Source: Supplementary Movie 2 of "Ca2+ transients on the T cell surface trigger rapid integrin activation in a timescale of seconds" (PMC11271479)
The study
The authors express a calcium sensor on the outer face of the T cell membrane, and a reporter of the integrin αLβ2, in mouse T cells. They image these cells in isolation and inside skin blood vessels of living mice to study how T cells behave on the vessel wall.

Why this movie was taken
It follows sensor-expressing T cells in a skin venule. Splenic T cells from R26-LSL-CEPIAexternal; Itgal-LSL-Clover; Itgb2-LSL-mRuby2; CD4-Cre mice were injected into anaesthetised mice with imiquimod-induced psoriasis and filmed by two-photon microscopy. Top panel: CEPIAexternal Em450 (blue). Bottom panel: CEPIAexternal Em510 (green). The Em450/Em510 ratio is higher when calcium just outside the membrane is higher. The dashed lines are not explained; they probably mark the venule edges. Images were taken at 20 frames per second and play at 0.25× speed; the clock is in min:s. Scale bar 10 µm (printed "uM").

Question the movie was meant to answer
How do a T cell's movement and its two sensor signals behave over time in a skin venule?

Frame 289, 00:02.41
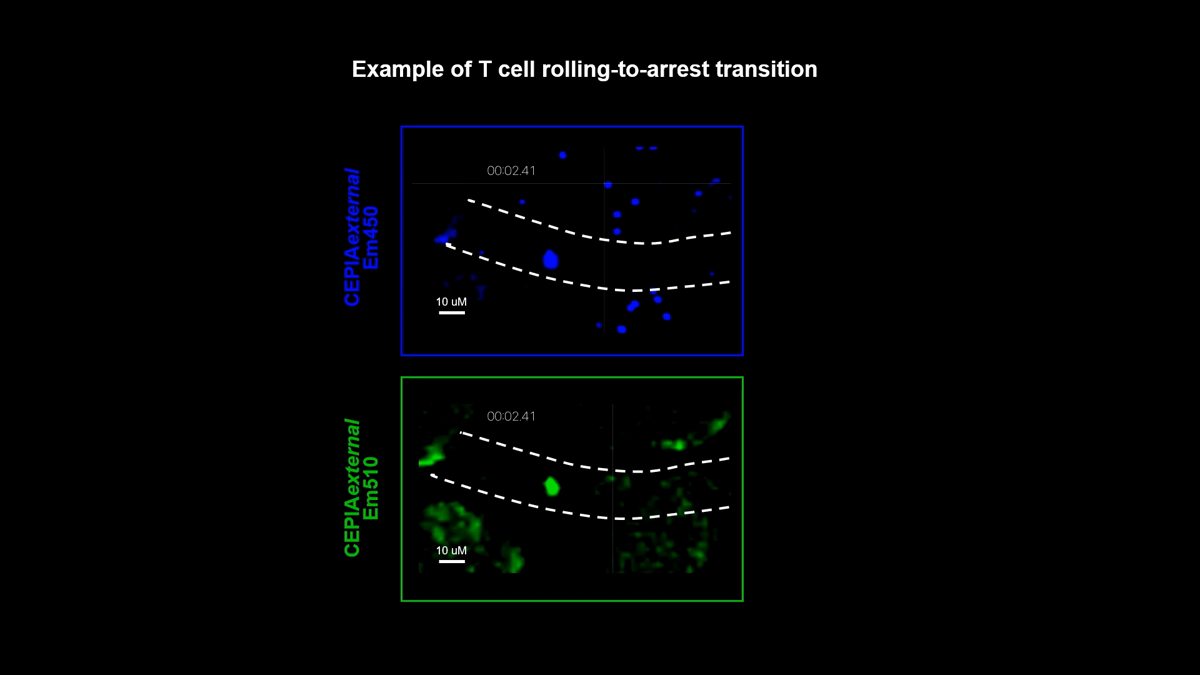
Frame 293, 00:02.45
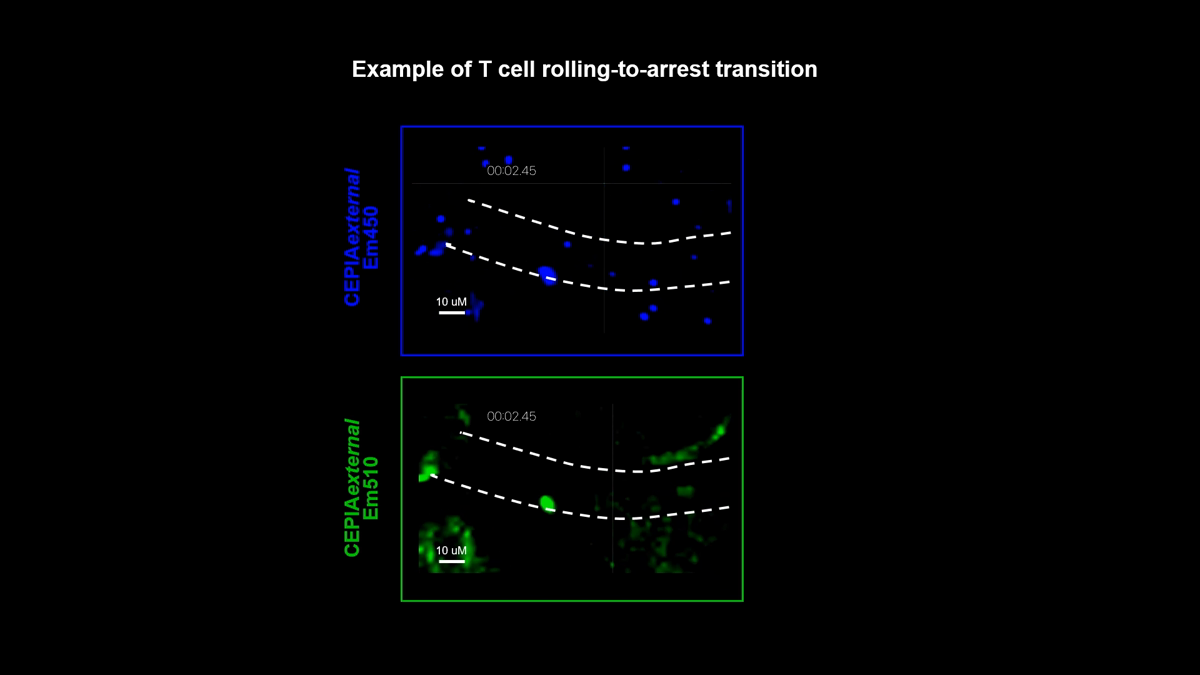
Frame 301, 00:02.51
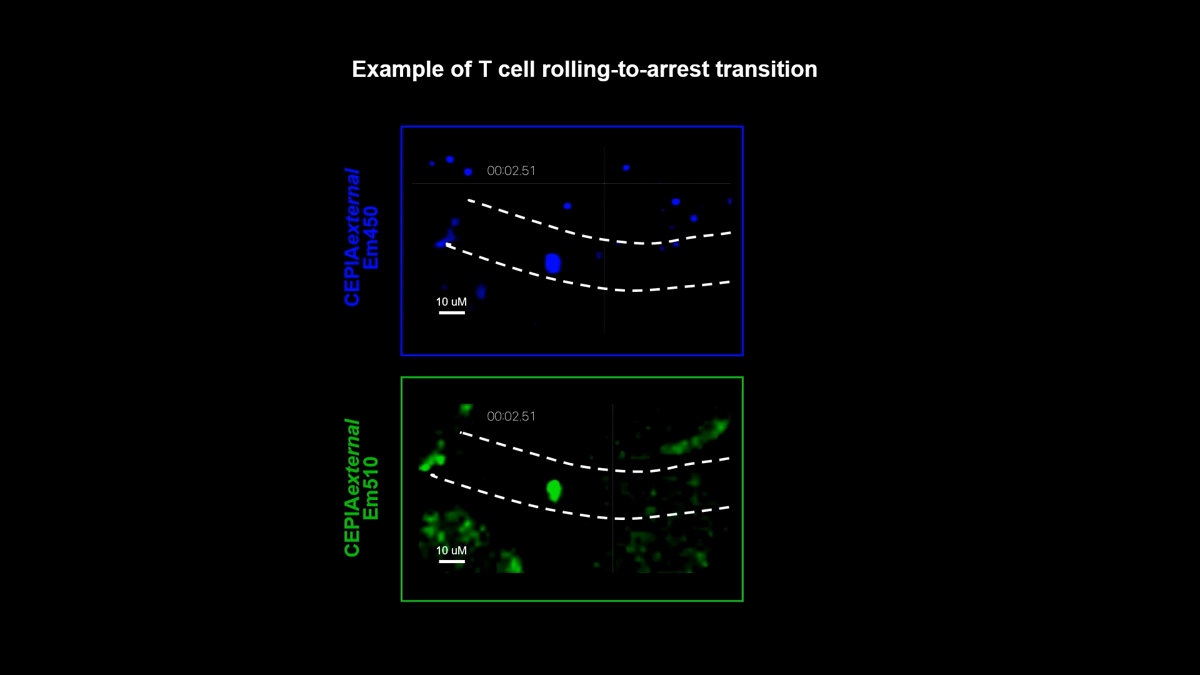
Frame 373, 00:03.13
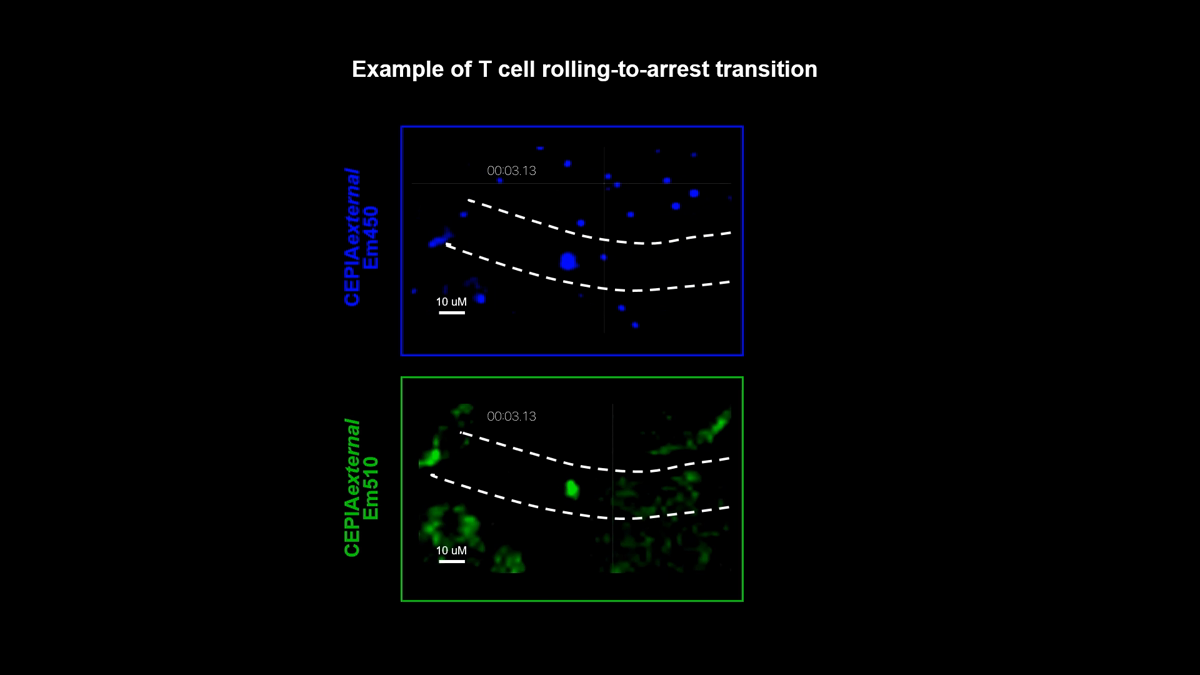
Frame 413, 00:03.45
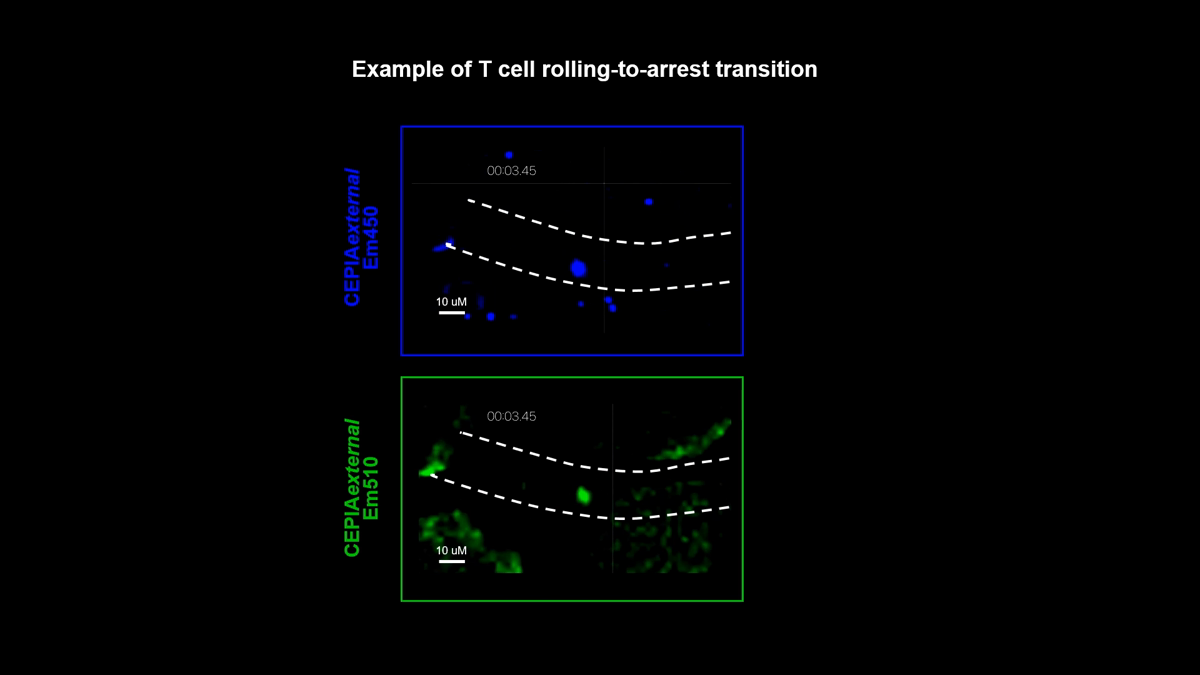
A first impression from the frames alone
Em510 dips while the cell rolls again and recovers as it brakes, with no matching Em450 fall. From about 2.4 s the cell's Em510 profile weakens and shrinks, staying low through about 3.5 s, while its Em450 profile stays strong or grows. Em510 then recovers before the last stop. The opposite tendencies argue against a simple loss of focus and fit a transient rise then fall of surface calcium. In published simulations, calcium replacing magnesium weakens LFA-1 binding to ICAM-1, so calcium could reversibly tune the grip. That link is a guess. A gradual rise in Em510 up to arrest would not include this dip.

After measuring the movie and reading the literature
Rolling T cell's green signal dips, then recovers
In one T cell in one mouse skin vessel, the green half of a surface-calcium sensor fades by about a third and comes back before the cell stops, while the blue half stays level; this could mean surface calcium briefly rose, but the saturated movie has no control that can prove it.

Untested first: the display is saturated, and no raw data, calcium-insensitive sensor, Clover-free cell or second pausing cell was available. The count is one dip in one cell in one movie, so the cause is open.

The cell rolls at about 22 µm/s, creeps from 1.45 s, rolls again at about 12 µm/s, slows at 3.5 s, makes one short move and stops at 4.5 s. The dip is seen. From creep to second roll, green Em510 falls to 0.66 of its level (95% 0.57-0.76) while blue Em450 stays at 1.02 (0.92-1.13); the ratio rises 1.55-fold and returns. A block bootstrap agrees. Green starts falling near 2.0 s, during the creep, rather than when rolling resumes. Frame noise cannot produce it (0 of 5,000 simulations), but a null keeping the whole slow spectrum produces such a bump in 26%, so one short record cannot set it apart from slow drift.

A shared focus loss is a poor fit. It should have taken blue to between 0.63 and 0.79, or 0.87 if the two panels have very different black levels. Tissue shows no dip and return, and the ratio changes while the cell moves about 2 µm. Something channel-specific happened. Brief surface-calcium recovery is one reading, about 35%: in dishes the sensor's colours shift in opposite directions, and the change fits its range. Against it, blue does not clearly rise, nearly the full sensor swing would be needed in a second, and blue grows into arrest when calcium loss should dim it. Rotation or unequal depth effects are at least as likely, about 40%. Clover light in the green channel is a third option; Suppl. Fig. 2c tests energy transfer only in vitro.

The grip idea is not supported. The ratio does not track speed (rho 0.05). Of three rolling episodes one carries the high ratio peak; the fastest has the same low ratio as arrest.

The paper does not report the dip. Its legend says green 'gradually increases' until arrest, its text says no recovery was seen in homing cells, and its averages show one slowdown. Fig. 8c, credited to this movie, spans 57 s with blue shrinking; the movie clock spans 6 s with blue growing. Surface-calcium recovery is already known in vitro from the same paper, over tens of seconds. What is left as new is a possible one-second recovery in one rolling cell. Searches found no such report; Movies 1 and 3 cannot test it.

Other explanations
1. Optical or geometrical change that affects the channels unequally (rotation showing another face, axial shift with mismatched focus, unequal clipping), about 40%, at least as likely as calcium. For: about 25 px of tissue drift with a jump near frame 293; the left Em450 structure fades steadily, suggesting depth drift; both channels rise together into arrest. Unequal black levels alone could hide about half of the expected Em450 loss (0.87 instead of about 0.68). Against: even that case lies below the Em450 interval; edge sharpness barely changes (48.3 to 47.6 for Em510, 59.4 to 58.1 for Em450).
2. αL-Clover light in Em510 varying with integrin-tail FRET, about 15%. For: the cells carry Clover and mRuby2, and I found no in vivo bleed-through control. Suppl. Fig. 2c shows unchanged Em510 lifetime with Clover present; the paper uses this against energy transfer, and it is mild evidence against heavy Clover content in vitro. Against: weak Clover excitation expected at 800 nm (general knowledge).
3. Position-dependent background or blood absorption, about 7%. Against: change while nearly stationary; blood should dim 450 more than 510 (general knowledge).
4. Noise or tracking error, about 3%. Against: AR(1) null 0 of 5,000; same at four thresholds.

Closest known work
Nearest, opened: PMC11271479 (source). Same sensor and cell type; CCL25 lowers surface Ca2+ in vitro, which recovers to about 0.6 mM over the next 30 s. So reversibility of surface calcium is already known in stationary cells. It reports no recovery in vivo. Left as new: only a possible recovery within about 1 s in one rolling cell before arrest, cause unproven.
PMC3392659 (opened, passages): intracellular Ca2+ cues for neutrophil rolling, arrest, polarisation; different compartment and cell.
PMC11658764 (opened, passages): intracellular Ca2+ at neutrophil LFA-1 clusters; little Ca2+ activity while rolling, a rise at arrest; no surface calcium.
Abstracts only: PMC10135767, PMC5291781, PMC5260098 (intracellular Ca2+ under flow); PMC3164198 (simulations of the LFA-1 I domain; the reader's Ca-for-Mg claim not verified); PMC13540261 (absorption and scattering bias in two-colour ratios).
My searches found no surface-calcium recovery in a rolling leukocyte in vivo; they cover openly licensed titles and abstracts only.

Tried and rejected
Rejected as sole cause: global gain (no tissue dip); common focus loss; fixed shading; threshold choice (dip at 40, 90, 128 and 190).
Went against the calcium or grip reading: phase-random null 0.26; ratio-speed rho 0.05; the Em510-speed correlation (-0.56) is beaten by Em450-speed (-0.75), so it is largely shared trend; no clear Em450 rise; Em450 rises rather than falls into arrest; unequal black levels weaken the focus test (0.87).
Inconclusive: lag correlation flat over about ±0.6 s; clipped-Gaussian fits (Em510 volume about -55%, Em450 about -16% from early creep to dip, so a partial shared loss, residual 15-20 grey levels); Movie 1 hue tracking. A second small ratio excursion at 4.57-4.69 s is only the tail of the first. First script failed on memory.

